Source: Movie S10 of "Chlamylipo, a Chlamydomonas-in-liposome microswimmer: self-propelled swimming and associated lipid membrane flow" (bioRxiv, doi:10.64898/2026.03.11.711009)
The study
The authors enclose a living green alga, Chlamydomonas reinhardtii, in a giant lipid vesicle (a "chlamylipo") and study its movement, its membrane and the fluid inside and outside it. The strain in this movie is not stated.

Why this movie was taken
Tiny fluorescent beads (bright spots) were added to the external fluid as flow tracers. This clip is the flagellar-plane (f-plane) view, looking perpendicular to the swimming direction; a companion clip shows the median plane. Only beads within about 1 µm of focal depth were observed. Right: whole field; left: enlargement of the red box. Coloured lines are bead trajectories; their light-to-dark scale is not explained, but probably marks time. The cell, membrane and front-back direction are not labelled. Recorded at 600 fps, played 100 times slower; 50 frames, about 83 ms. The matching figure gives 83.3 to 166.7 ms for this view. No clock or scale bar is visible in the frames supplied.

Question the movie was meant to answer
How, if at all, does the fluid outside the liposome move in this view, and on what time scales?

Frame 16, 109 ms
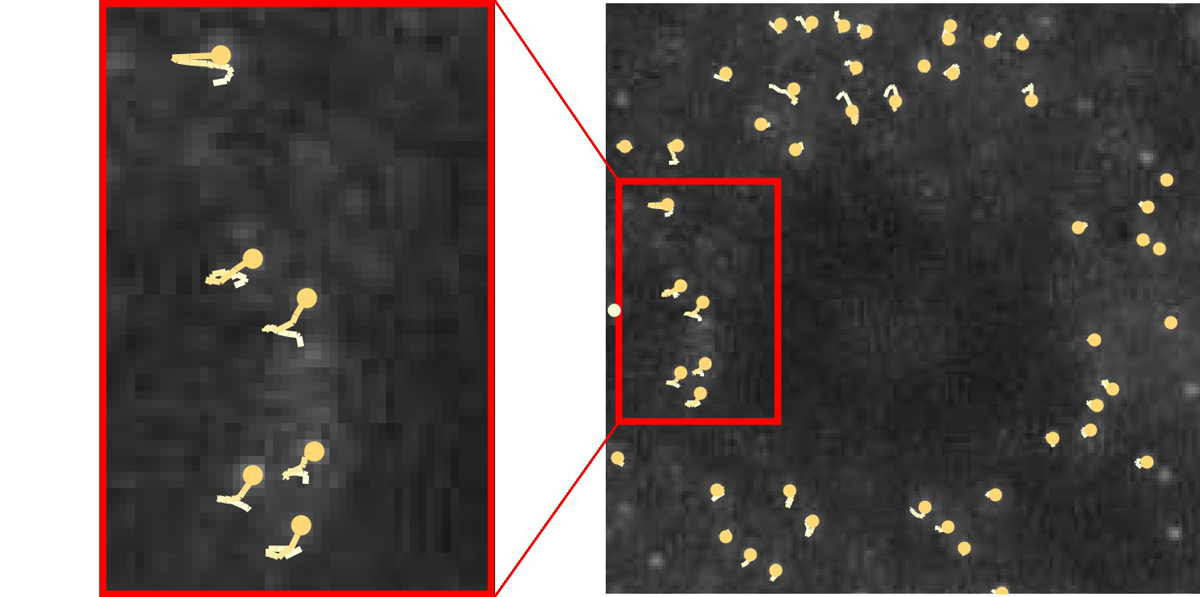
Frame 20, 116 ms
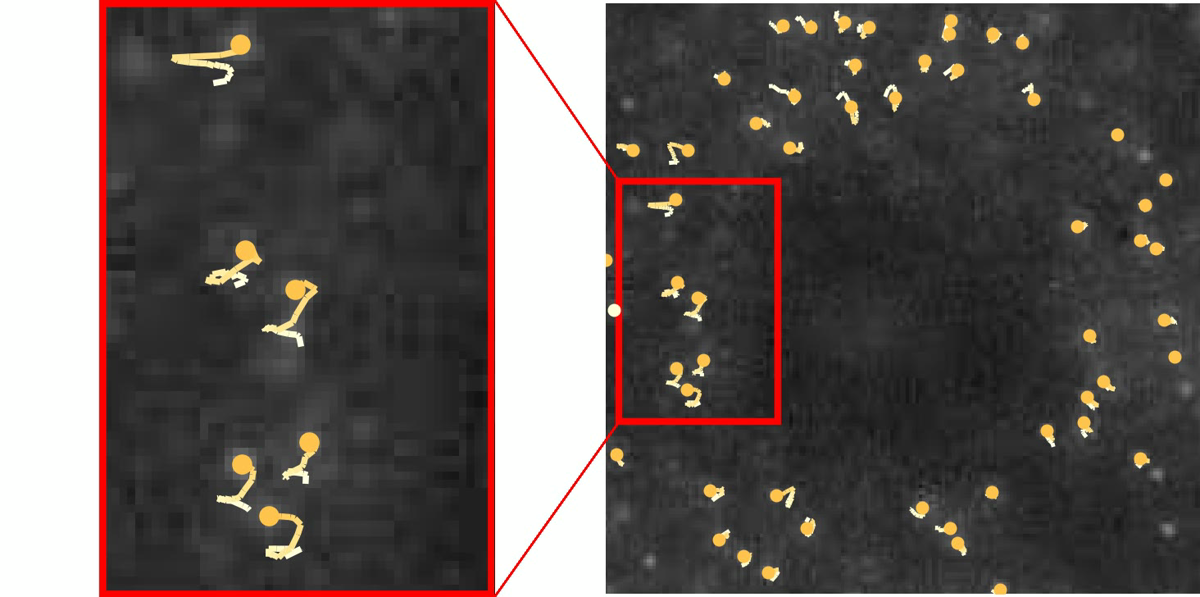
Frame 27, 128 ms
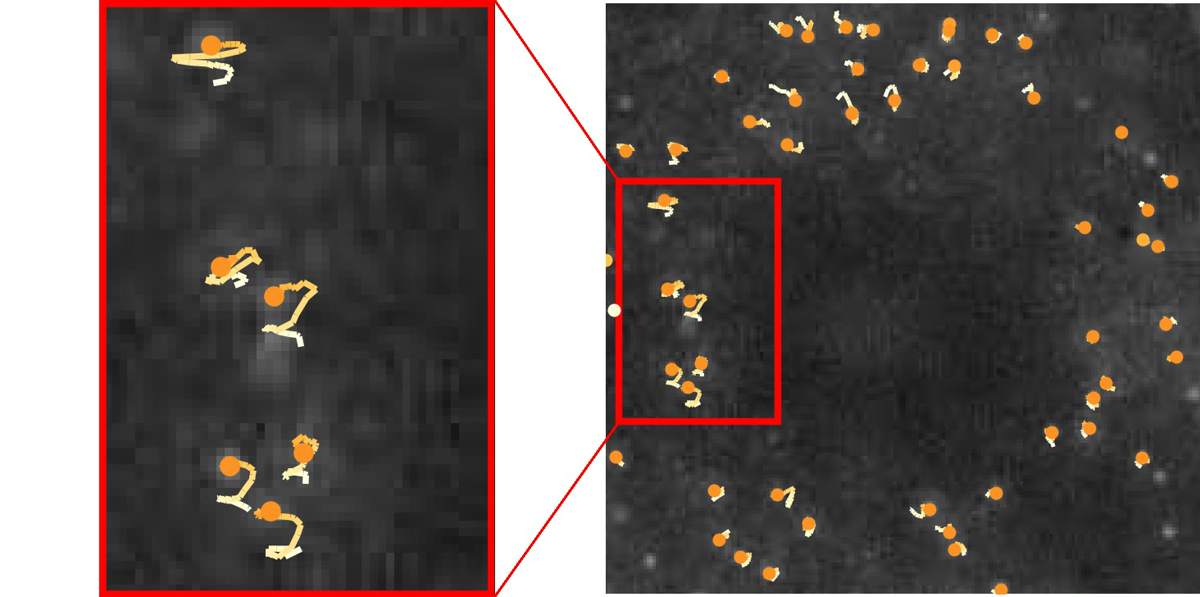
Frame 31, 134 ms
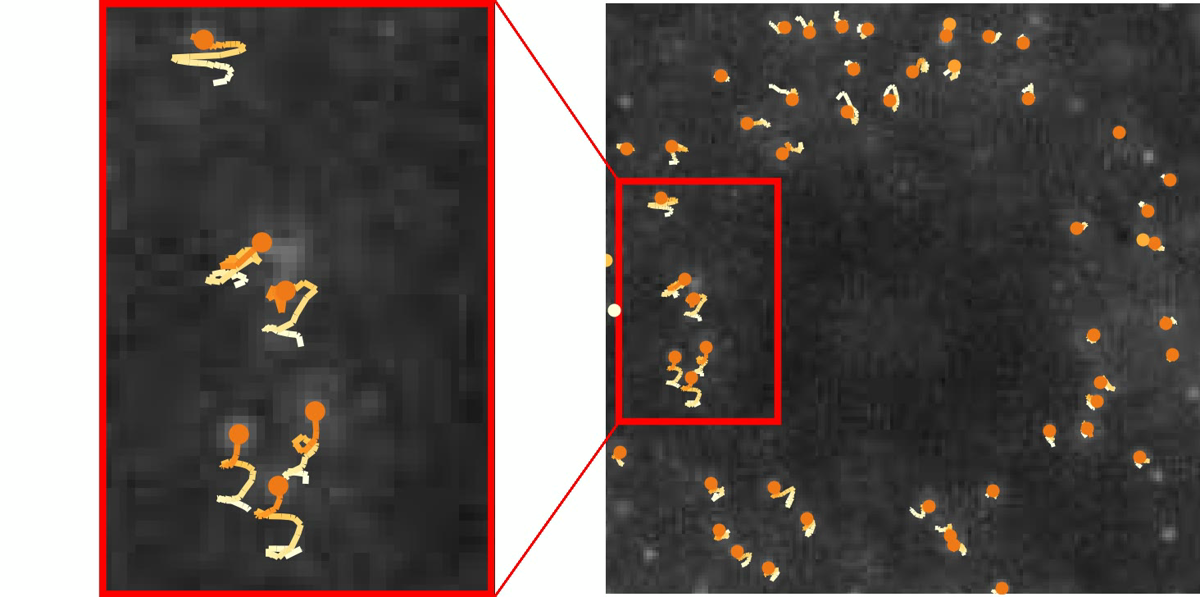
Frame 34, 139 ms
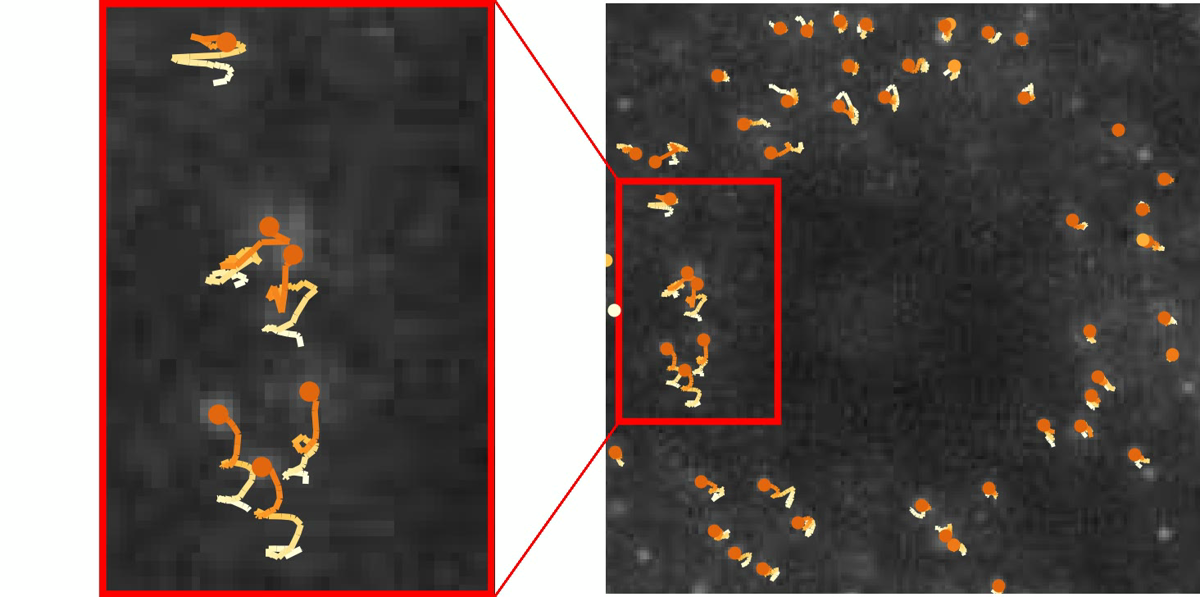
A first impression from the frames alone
The fluid push rotates from beat to beat: inward, then along the flank, then outward. Seen in frames: the three advances toward the top sector (about 104-111, 128-138 and 151-162 ms) point in different directions. By eye from the close-ups, the outer and lowest beads run roughly 25 degrees inward of the flank line, then almost along it, then roughly 25 degrees outward. The inner bead turns the same way, by a little less. Inward turning points come near 110, 132 and 151-155 ms, closer together than the pulse onsets (about 104, 129, 154 ms), so the push slides from the inward to the outward part of the radial swing. Earlier notes treated the advances as one repeated step and the third direction as variation. The vesicle outline does not easily explain it: beads climbing toward the equator of a round body should see the tangent tilt the other way. Inference: the force pattern may be turning relative to the focal plane, for example because the enclosed cell rolls or its stroke plane precesses. About 25 degrees per 25 ms beat is the same order as the roughly 4 Hz slow flow reversal in the companion record, but three beats are too few to equate them. A growing outward drift or vesicle creep could give the same result.

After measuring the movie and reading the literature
Fluid pushes change direction, but not steadily
Beside one lipid bubble carrying a swimming alga, three neighbouring beads are pushed in a turning direction over three flagellar beats, but in the full one-second recording the beats just before and after break the trend, and elsewhere on that side turns went outward as often as inward (3 of 14 runs each way).

What speaks against the claim comes first: followed beyond the clip, the same beads do not keep turning. What could not be tested is the cause, because the cell and flagella cannot be seen in these movies.

A living alga inside a lipid vesicle pushes the outside water about 40 times a second. The first reader saw three beads pushed inward, then along the flank, then outward over three beats, and suggested that the force pattern turns as the cell rolls.

In the clip the turn is there in 3 of 3 beads: +32, 0, -21; +28, -16, -29; and +17, -18, -24 degrees. First and third pushes differ beyond jitter for two beads; the second-to-third step does not for any. Constant drift does not remove it, and the swing-to-push phase slides the same way in all three. The drawn tracks match beads retracked in Movie S11. The three share one flow, so this is one event in one vesicle.

S11 contains the clip, starting at 190 ms. One beat earlier all three pushes were more outward than the 'inward' one (25, -14, -33 against 38, 22, 0); after it two beads turn back inward or upright (+32, +1) and one goes on outward (-45). Elsewhere on the flank, 3 of 14 three-pulse runs turned outward by 30 degrees or more and 3 of 14 turned inward. Independent noise predicts about one each way, so slow swings in both directions may exist, though the runs overlap. A planted turn was recovered on average, but 40% of single trials missed it, so the test is weak for one bead.

Shared sideways motion is an uncertain part. Against the beads above, below or the mean of three sides, the third push is near vertical; against the right side or far field it stays outward for the lowest bead and slightly so for the others. The vesicle creeps left.

My reading is a back-and-forth, beat-to-beat change. A rolling, wobbling cell is a plausible source, inferred only: the authors report rolling and precession and say oblique flow could not be accurately detected; their kymograph from another vesicle shows unequal protrusions varying between beats; free cells roll through a tilted beat. Steady turning is unsupported, and its match to roll rate is numerical, since roll is about an axis in the image.

Fig. 4 plots the tracks without analysing push direction. Deciding more needs every frame, more near-wall beads and the flagella imaged together.

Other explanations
1. Steady turning at about 25 deg per beat because the cell rolls: about 7%. For: the paper's 2.2 Hz roll (another vesicle) gives about 20 deg per beat; upward episodes recur about every 240 ms (read by eye). Against: trend broken at both ends; turns in both senses elsewhere (3 and 3 of 14); roll is about the in-plane axis, so it need not turn the in-plane direction at that rate.
2. Irregular or slow modulation of push direction by roll, wobble or precession: about 15% as a distinct, regular effect. For: both-way turns exceed the independent-noise expectation. Against: no repeatable phase; beat-band coherence between regions only 0.30-0.66.
3. Pure smooth drift or vesicle creep: about 5%. Against: constant-drift subtraction leaves the turn.
4. Curved flank: about 3%. In the clip the beads climb 13-18 px, from y 166-175 to 149-162, around a disc centre at y about 155; the two higher beads pass mid-height by a few px, the lowest does not reach it. Below mid-height the tangent should turn from outward to vertical, the opposite of what is seen.
5. Marker or tracking artefact: about 2%; raw tracks agree with markers.
6. Flagella beating at unequal rates or slipping: about 3%. A 50-57 Hz component appears in several regions, including far from the vesicle, so vibration is not excluded. Untestable here.

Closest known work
Nearest: PMC13333194 (passages opened), the published source: same movies; beat-rate motion, 4 Hz migration, rolling and precession. Left as new: only the measured beat-by-beat angles in one vesicle. PMC7617974 (opened): free Chlamydomonas roll at 1-2 Hz through a nonplanar beat tilted about 17 deg, and force asymmetry gives helices; no vesicle, no tracers per beat. PMC7014799 (one passage opened): the beating plane rotates at 1-3 Hz in free swimming; forces on held cells. PMC3973360, PMC7616081 (abstracts only): slips and noisy beating. PMC8860840, PMC7892747 (abstracts only): squirmer-in-drop theory. Seven searches found no paper measuring beat-by-beat pulse direction outside an enclosed alga.

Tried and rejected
My first count, 0 of 8 outward runs, depended on a narrow selection of beads and beat spacings; the wider one gives 3 of 14 outward and 3 of 14 inward. My first statement that the third push stops being outward in the vesicle frame holds for the top, bottom and mean references but not the right or far ones. Region phases over 1 s were too incoherent to read. Per-pulse drift subtraction on S11 gave unstable angles. S10 was first assumed to start at 83 ms of S11; it starts at 190 ms, so highlighted bands in checks are wrong. The first tracker failed on the upper boxed beads and froze the inner marker in the last 4-5 frames. Downward m-phase pulses were too few.

